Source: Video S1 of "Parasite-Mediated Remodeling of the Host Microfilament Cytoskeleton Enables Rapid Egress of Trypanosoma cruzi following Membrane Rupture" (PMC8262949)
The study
The authors infect cultured cells with T. cruzi, the parasite of Chagas' disease, and use live confocal imaging, electron microscopy and actin staining to study the late part of the intracellular cycle and how parasites leave the host cell.

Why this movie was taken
It is part of the basic description of infected cells late in the cycle. A Vero cell (monkey kidney epithelial line) containing trypomastigotes, the flagellated form of the parasite, is filmed live at 37°C by confocal microscopy. Left: transmitted light (DIC in the paper). Right: green fluorescence of the same field, most likely CMFDA, a dye that enters living cells, becomes fluorescent and is trapped in the cytosol; loss of green would report leakage. The caption does not name the dye. The printed clock runs from 0 to about 70 min over 193 frames, about 22 s per frame. Scale bar 20 µm.

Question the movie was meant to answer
Late in infection, what do the parasites inside the host cell do, and do the cell's shape and green signal change or stay the same over time?

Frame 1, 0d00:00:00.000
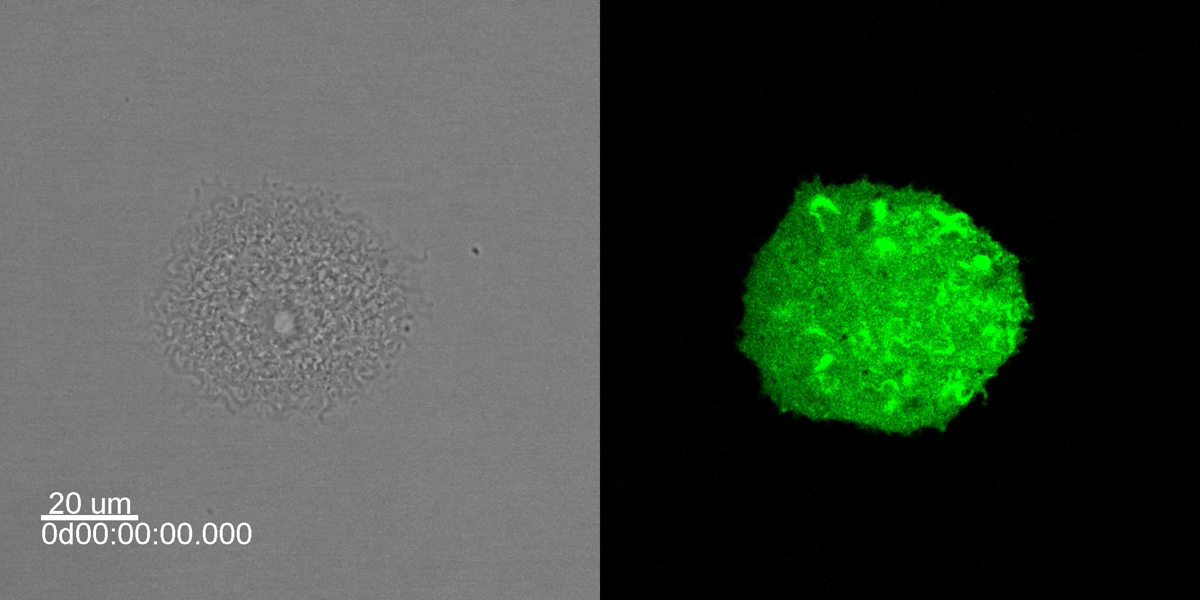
A single Vero cell has become a container for T. cruzi trypomastigotes near the end of the intracellular cycle. From other work, the parasite escapes its entry vacuole, divides in the cytosol as amastigotes, then transforms into slender, motile trypomastigotes whose flagellum is attached along the body by an undulating membrane. These must cross the host plasma membrane to reach the blood or new cells. The movie tests whether the crowded host keeps its shape and holds its cytosol while they move inside.

At the start, the host appears packed: transmitted light shows short, wavy, thread-like profiles throughout the cell, consistent with many trypomastigotes. The host is broad and roundish, about 60 µm across. Its cytosol still holds the dye, probably CMFDA, with a sharp boundary against dark medium, so the membrane shows no sign of gross leakage. Brighter curved and compact bodies within this diffuse signal are probably parasites that took up and trapped the dye themselves, though dye-rich host structures could contribute. Short spikes and a curled thread fringe the cell edge; they may be host retraction fibres or filopodia, or flagella pressing outward. One frame cannot separate these, nor show whether the parasites are swimming.

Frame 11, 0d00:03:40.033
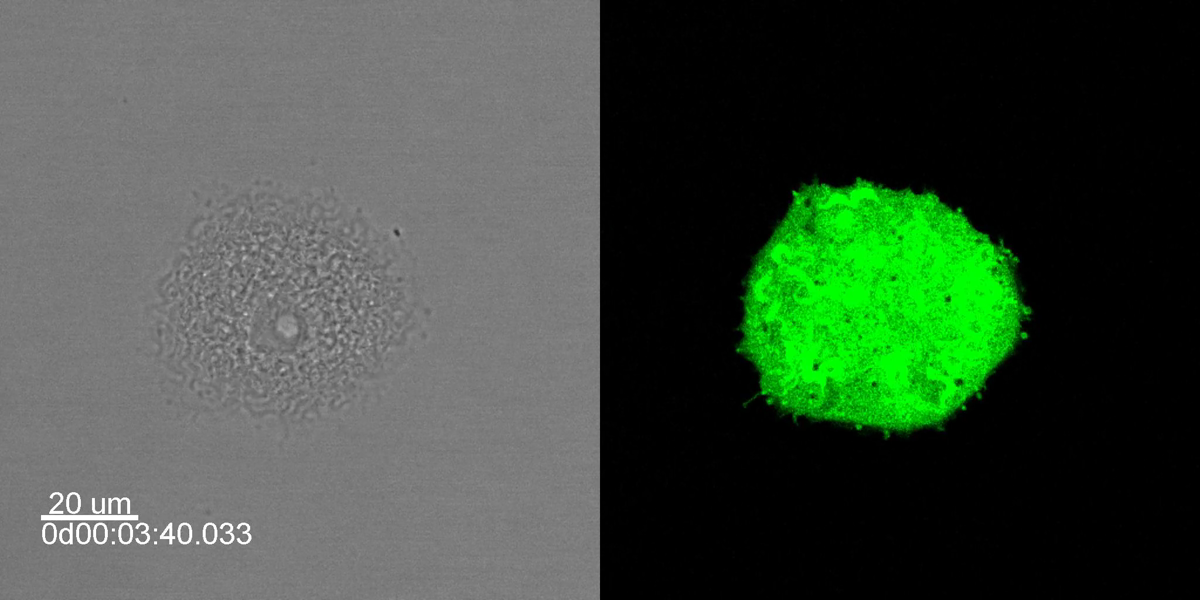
The trypomastigotes are probably swimming inside a living, intact host. The bright curved bodies occupy new places and take new bends in each successive exposure, often 22 s apart, too much rearrangement for passive drift; individuals cannot be followed across these gaps. This supports reading them as dye-loaded parasites, probably driven by flagellar beating.

The host barely yields to this traffic: its angular outline and width persist, and the round central structure, possibly its nucleus, stays almost in place. A membrane supported by cortical actin and anchored to the substrate could resist the pushing, though actin is not labelled here. Fine threads appear briefly at different points on the margin, now at the lower left, as expected if flagella or parasite tips poke outward and withdraw; none is seen escaping.

The cytosol keeps its dye. The present brightness follows a dimmer moment, so this up-and-down change probably reflects focus or detection rather than dye gain, and gives no sign of leakage.

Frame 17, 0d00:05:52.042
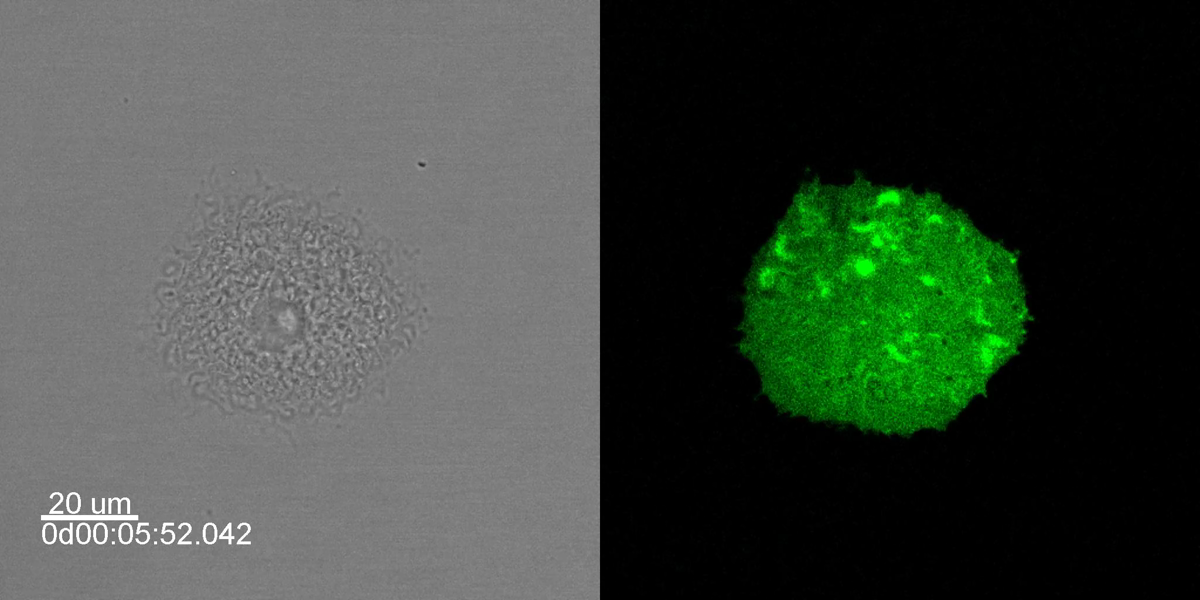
The trypomastigotes keep rearranging inside a host that holds its shape. Bright curved bodies take new positions and bends at each 22 s exposure, while the host's angular outline, width and spiky margin barely change. At 4:46 a hooked thread about as fine as a flagellum protrudes from the lower right margin, and it is gone by the next exposure. A fringe of fixed retraction fibres would not behave this way, so a parasite's flagellum or tip probing the membrane and withdrawing is more likely, though a host filopodium is not excluded. No parasite is seen leaving.

The cytosol dims sharply in the last 22 s, leaving discrete bright bodies on a weaker background. A membrane breach could do this, but the drop is probably not leakage: the edge stays sharp, the earlier dimming recovered, and at 4:02 bright and dim bands crossed one scan, pointing to unstable focus or illumination. Lasting loss in later frames would challenge this reading. Small dark spots that change place are probably vesicles or organelles excluding the dye.

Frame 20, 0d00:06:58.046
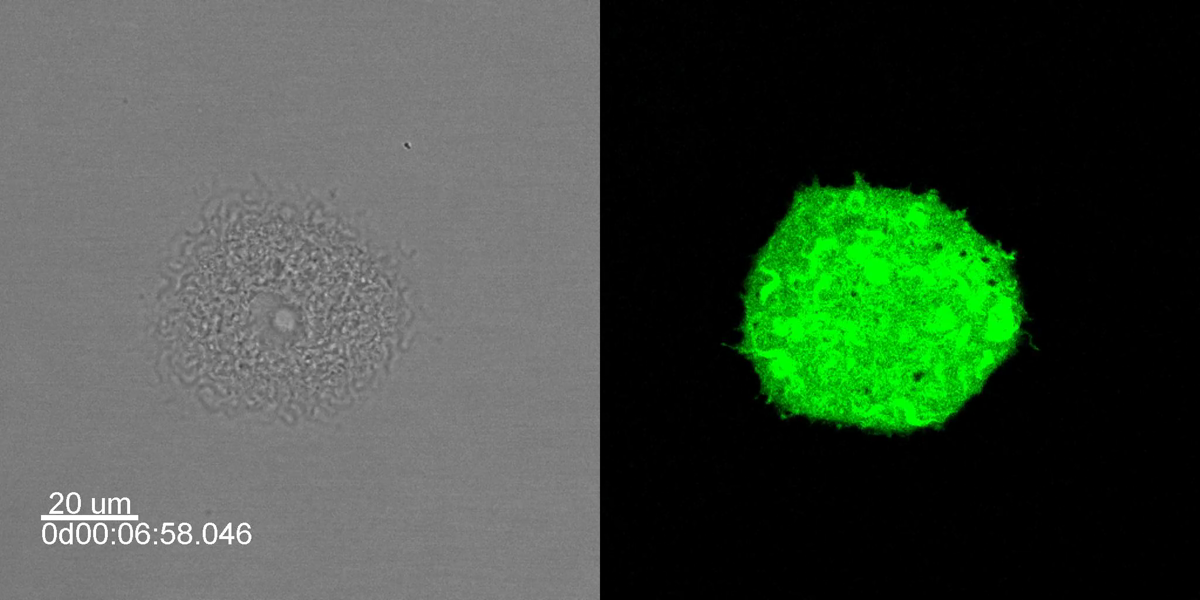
The host is still sealed, and the trypomastigotes keep moving and pressing on its edge. Cytosolic dye recovers within 22 s of the dim exposure at 5:52 and is brightest now. Leaked dye could not return from dark medium, so this supports the earlier reading of a focus or illumination change rather than a breach.

Curved bodies occupy new positions in each exposure, now merging into broad bright patches, probably overlapping parasites, though higher brightness also blurs them together. Fine dye-filled threads now project from opposite sides of the host. The left one appears to continue inward to a bright body just beneath the membrane, which strengthens the case for a parasite pushing outward. Trypomastigotes swim flagellum first, so the flagellum probably leads. Whether host membrane still sheathes these threads cannot be resolved.

The host outline and central round structure hold, and no parasite is seen leaving. Several dye-excluding spots now lie near the upper right margin, probably vesicles or organelles shifted by the traffic.

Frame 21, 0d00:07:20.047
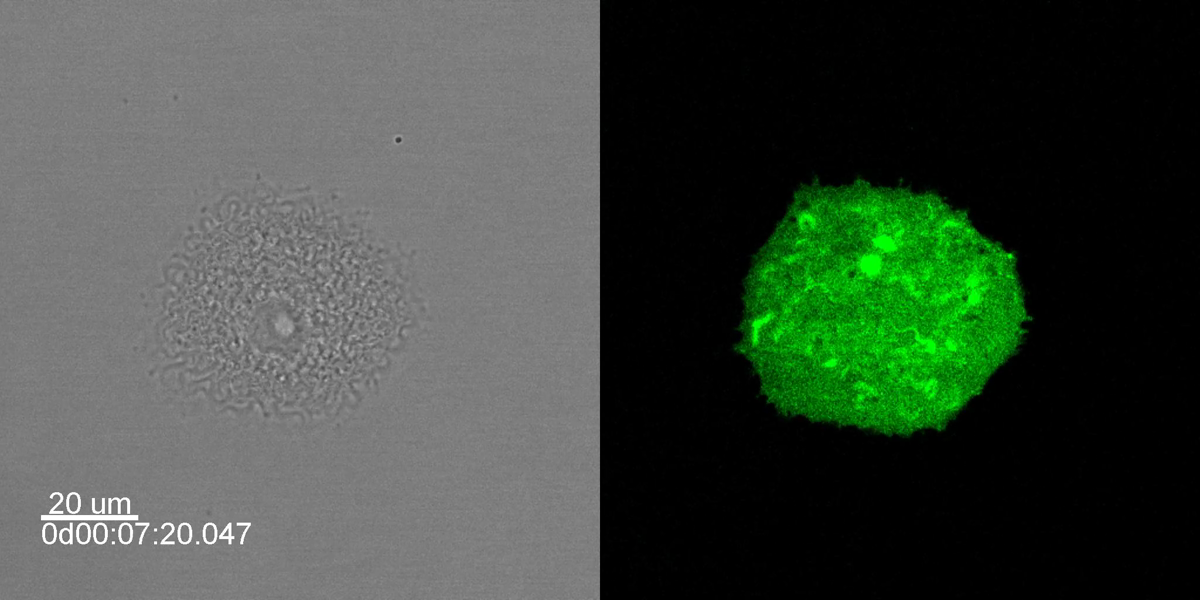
The trypomastigotes keep moving inside a sealed host, and their probing of its edge is again temporary. The long threads that projected from opposite sides at 6:58 are gone 22 s later, with no parasite visible in the medium beside them. They probably withdrew, although a shift out of the focal plane could also hide them.

Against the dimmer cytosol, one compact bright body in the lower right interior carries a wavy thread about 9 µm long. This looks like a trypomastigote with its flagellum or slender end extended, and strengthens the case that the bright bodies are dye-loaded parasites. Not all need be swimmers: two rounded bodies, about 4–5 µm across, lie above the cell centre where a broad bright patch sat before. They may be coiled parasites, remaining amastigotes or dye-rich host structures.

The host outline and central round structure hold. The dimming again fits changing focus or detection, since the edge stays sharp.

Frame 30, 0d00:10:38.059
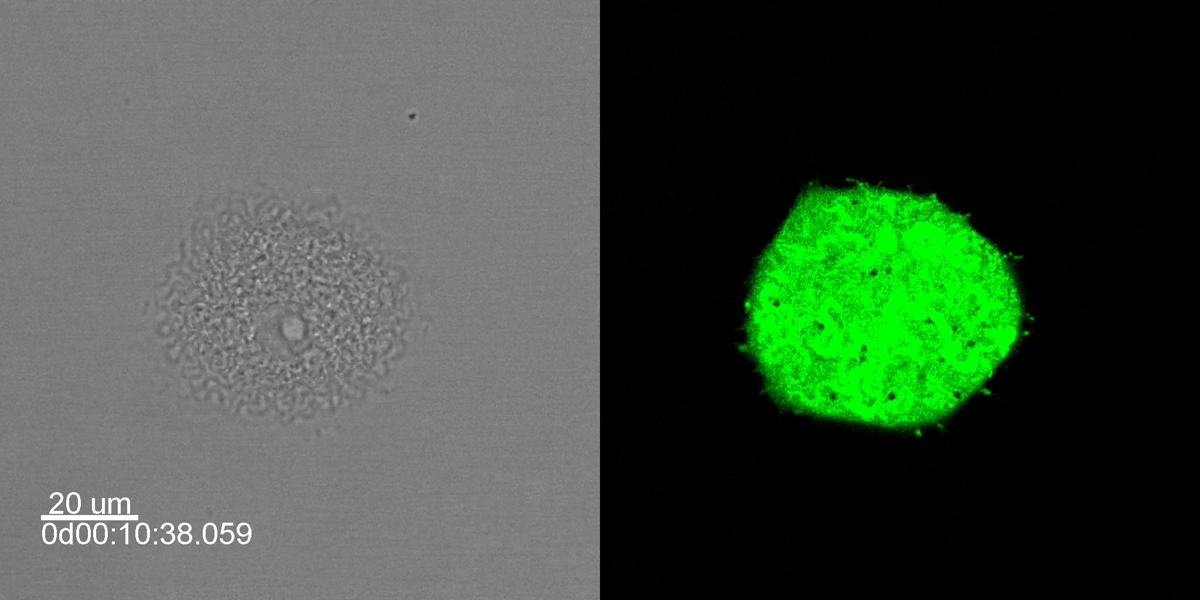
The host remains a sealed container while trypomastigotes circulate inside it. They now show their form more plainly: at 8:04 a hooked, dye-bright body near the lower left margin trails a fine wavy thread, and at 9:32 a thick crescent lies against the left edge with a thread-bearing body nearby. Both fit a curved parasite body with a flagellum or slender end. The compact pair from 7:20 does not persist in place; similar blobs appear at changing sites, which favours coiled or overlapping swimmers over fixed host structures.

The short marginal spikes largely keep their places until 10:16, so many are probably host retraction fibres rather than probing parasites. The nucleus-like centre's bright core shifts about 2 µm, perhaps jostled by traffic.

At 10:38 the cytosol looks far brighter, its edge softens, and fine threads and dots stand just outside. A different focal height probably explains much of this, with more dye-excluding vesicles coming into view. Neither dye loss nor parasite release is evident.

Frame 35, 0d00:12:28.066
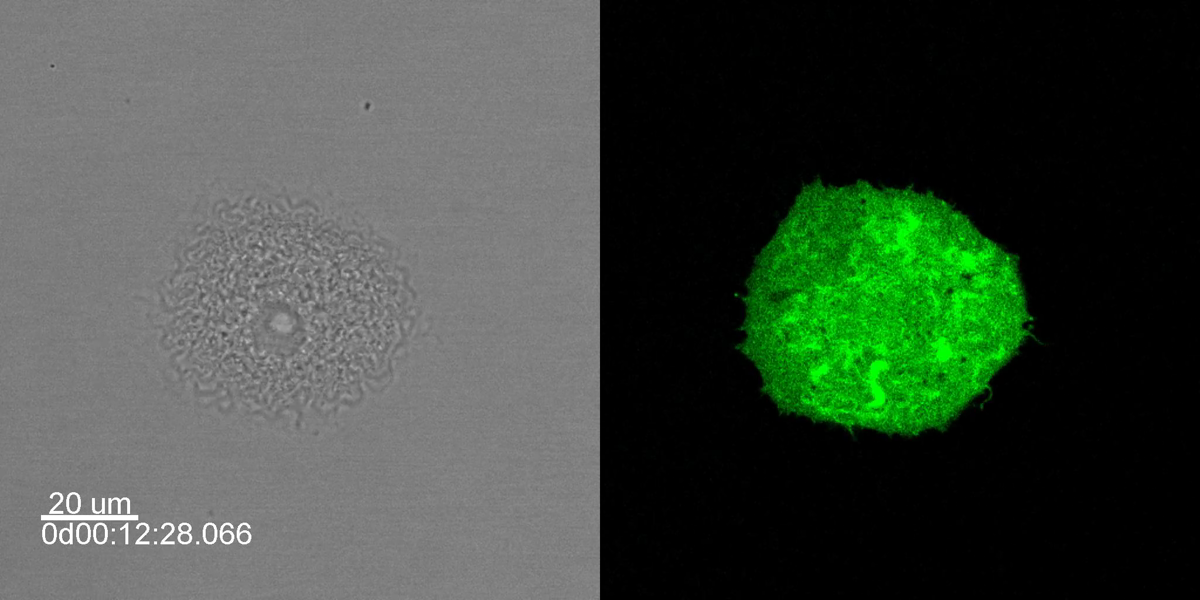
The trypomastigotes keep swimming and probing a host that stays sealed, and one now shows its whole form: a dye-bright S-shaped body in the lower interior, about 2 µm thick and 10 µm end to end, matching a trypomastigote bent in a swimming wave. At 11:00 a similar wavy body near the lower left margin continues into a fine thread that crosses the host edge. This is the clearest sign yet that some protrusions are pushed by parasites, probably flagellum first. That thread is gone by 11:22, when a hooked one stands out on the left; now others project from the right side. Each retreats or leaves focus, and no parasite is seen outside.

The host outline holds, so this pushing has not visibly overcome its membrane and cortex. The cytosol dims at 11:22, recovers, then dims again now. Dim exposures show sharper marginal spikes and fewer bright bodies, suggesting a plane nearer the substrate rather than leakage; later recovery would confirm this.

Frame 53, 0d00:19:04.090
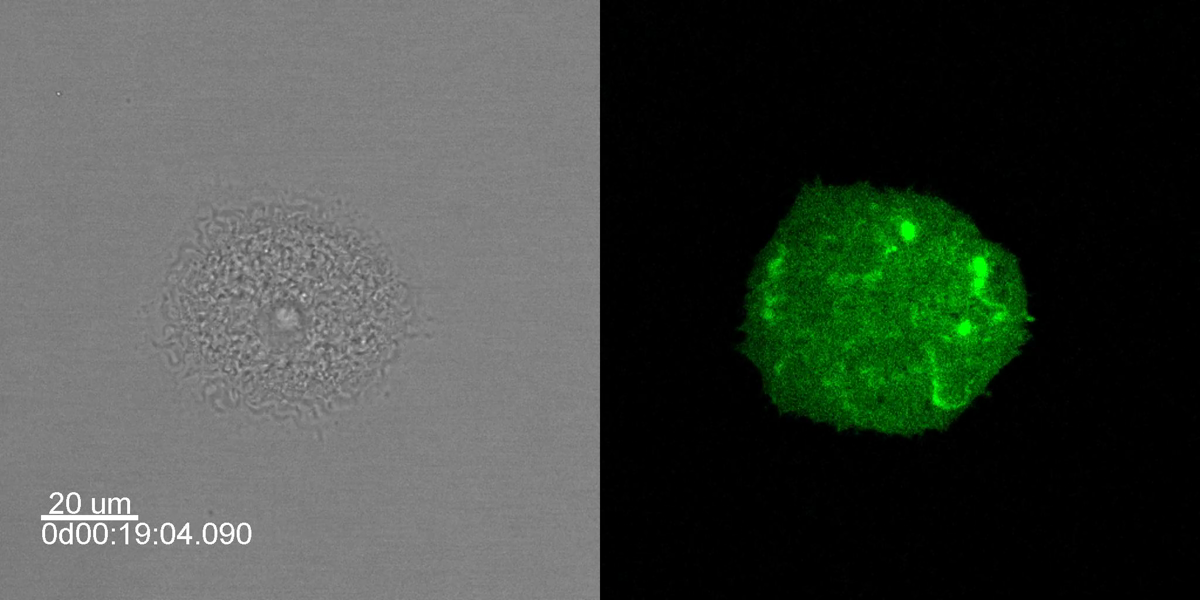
The trypomastigotes keep swimming in a host that still holds both its shape and its dye. The cytosol brightens again within 22 s of the 12:28 dimming and is brightest at 13:12, then swings repeatedly, dipping at 13:34 and peaking again at 16:08 and 18:20. This recovery argues that the dimming at 12:28 was not leakage, and the deeper dimming at 19:04, with its sharp edge, probably has the same optical cause. The dye outline is slightly broader in the dimmest exposures than in the brightest ones, about 59 against 57 µm, as expected if a dim slice cuts a dome-shaped cell nearer the substrate. Spike sharpness is weaker evidence, because the spikes are also crisp in some bright exposures.

During the bright phases, many hooked, S-shaped and looped bodies lie just inside the margin, in new places each time. Swimmers probably reach the membrane and its cortex, then bend and turn along it. A thread projects from the right side at 16:30, and another outside the upper right margin at 17:58 is gone at 19:04.

The dim exposure now isolates a J-shaped thread about 20 µm long in the lower right, about the length of a trypomastigote, and a compact body whose wavy thread runs toward the right edge. No parasite is seen leaving.

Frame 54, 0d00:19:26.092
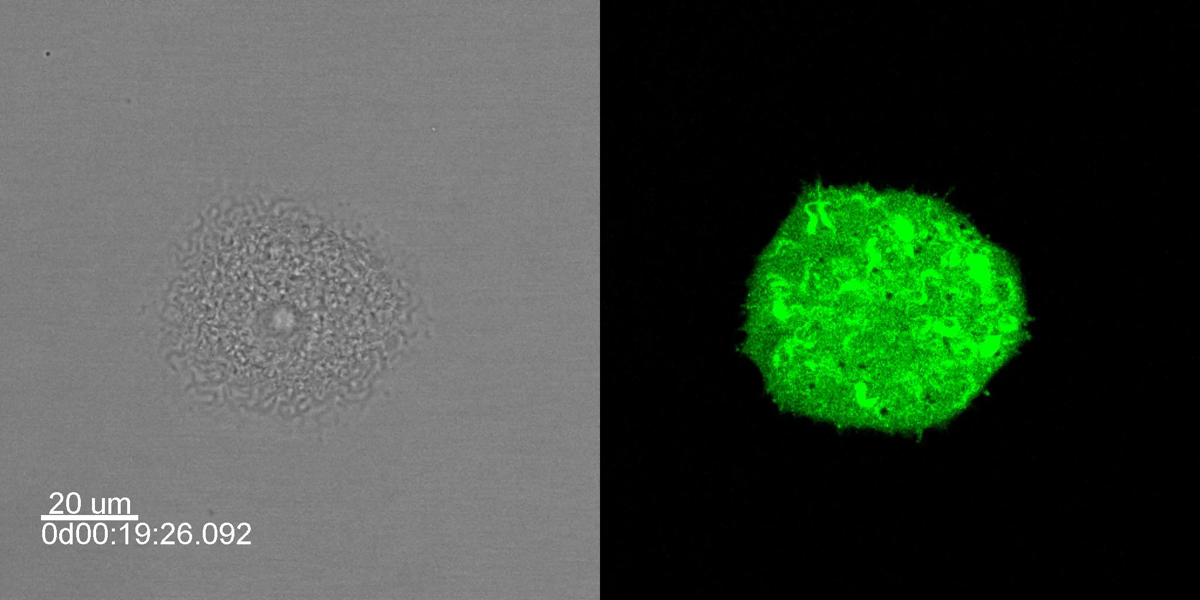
The host regains its full dye signal within 22 s, so the dimming at 19:04 was not a leak either, as I suspected. The cell remains sealed while trypomastigotes work at its edge.

Two dye-bright bodies now lie side by side at the upper left corner, where none stood out before. Each has a thick part facing inward and a thin extension toward the margin, as expected of trypomastigotes arriving flagellum first. One extension hooks back just inside the edge; the other seems to continue into a fine thread outside. Probably one parasite is deflected by the membrane and cortex while the other pushes a narrow protrusion, though a host spike lying in line is not excluded.

The J-shaped thread has gone, but two compact bright bodies in the upper right and right keep their places. Some contents therefore move little over 22 s, perhaps coiled or resting parasites, or host structures. The outline holds and no parasite is seen leaving.

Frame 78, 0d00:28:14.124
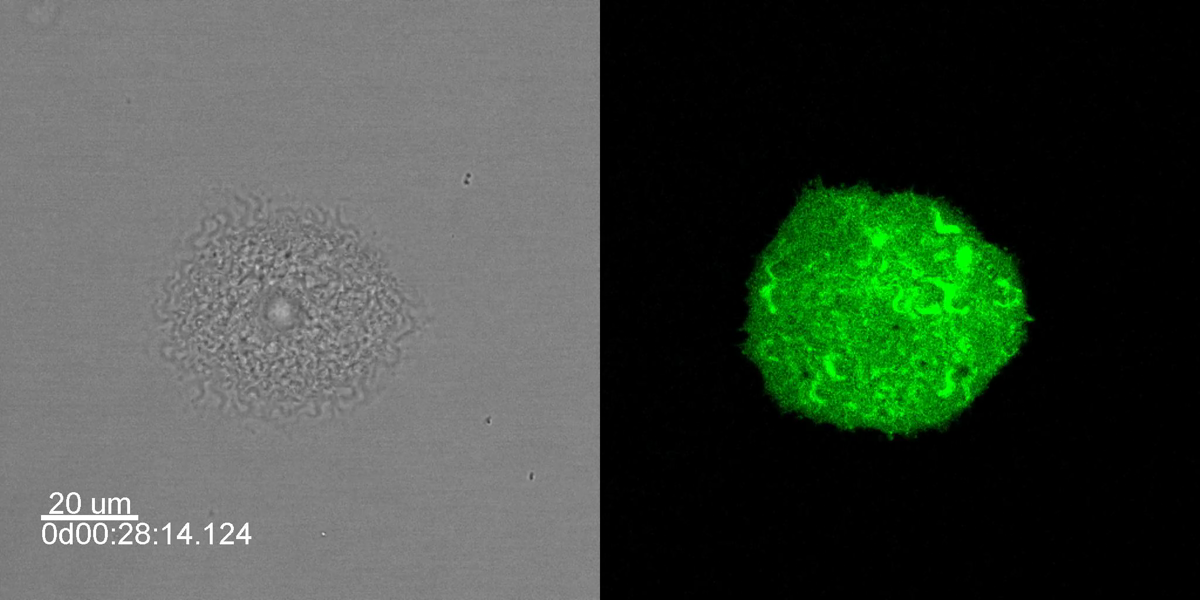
The trypomastigotes keep swimming inside a host that stays sealed for another nine minutes. The pair seen pointing at the upper left margin has not broken out: an arched body lies just inside that margin at 20:54, and at 22:22 a long one lies along the upper edge. They may not be the same individuals, but both fit swimmers that meet the membrane and cortex and turn along it. A thread outside the lower right margin at 22:22 is again temporary.

An object outside the host is probably a visiting free parasite rather than an escaping one. In transmitted light an object of trypomastigote size enters from the lower border of the field at 23:28, appears as a rod about 8 µm long against the host's right edge at 25:18, and lies beyond that edge at 25:40. It then passes over the top of the host as a hooked or C-shaped body and reaches the upper left corner of the field by 28:14. The changing bends suggest a swimmer, though 22 s gaps leave its identity unproven, and it carries no visible dye.

Dye falls at 25:18, recovers by 26:46 and is lower again now, so the first dip was not leakage. Transmitted light shows many wavy profiles around the periphery, still inside the dye-filled outline. They outnumber the bright bodies, probably because the confocal slice, or uneven dye loading, shows only some parasites.

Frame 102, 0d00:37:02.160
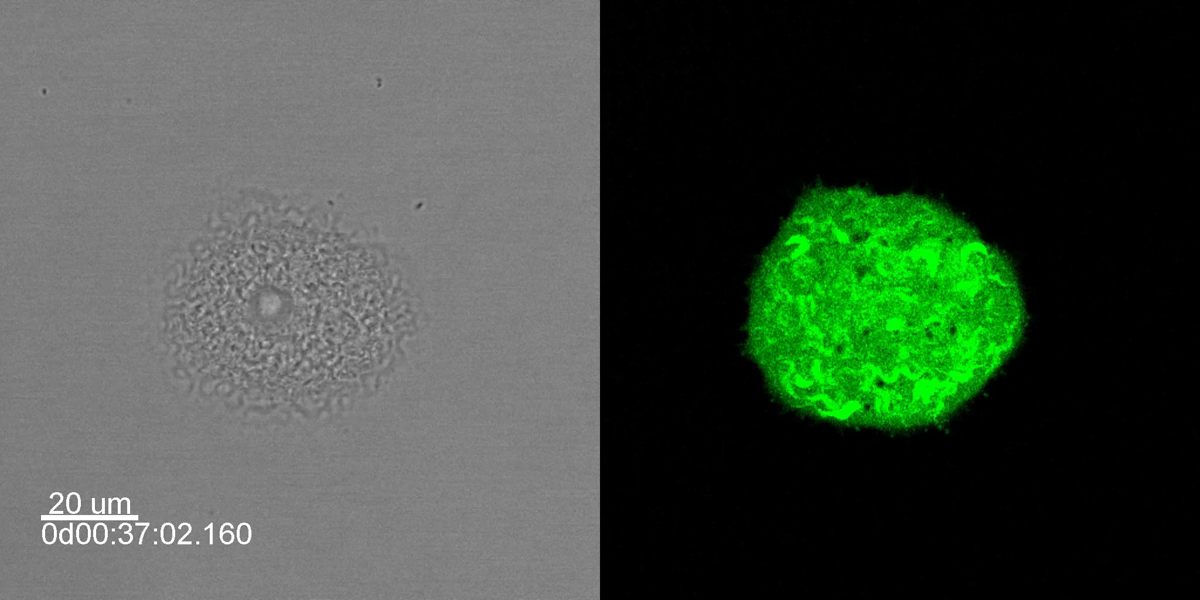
The trypomastigotes keep swimming, and the host still contains both them and its dye at about the halfway point. Dye signal rises again by 29:42, so the lower level at 28:14 was not lasting leakage; a second dip around 34:06 also largely recovers by 37:02, with no accompanying collapse of the outline.

At 32:38 a parasite at the upper left corner shows a thick body tapering into a thin extension that hooks back just inside the margin, much like the pair at 19:26. It has gone by 34:06, but another thick body with fine threads lies near that corner at 35:34. Swimmers are probably deflected there repeatedly, although chance encounters in a crowded cell would look similar. By 37:02 many wavy bodies crowd the lower margin, lying along it rather than crossing it. This again suggests that the membrane and cortex redirect them.

The nucleus-like centre shifts about 2 µm late in the interval while the outline stays nearly fixed, so the interior is probably being stirred within a stable shell. No parasite is seen leaving.

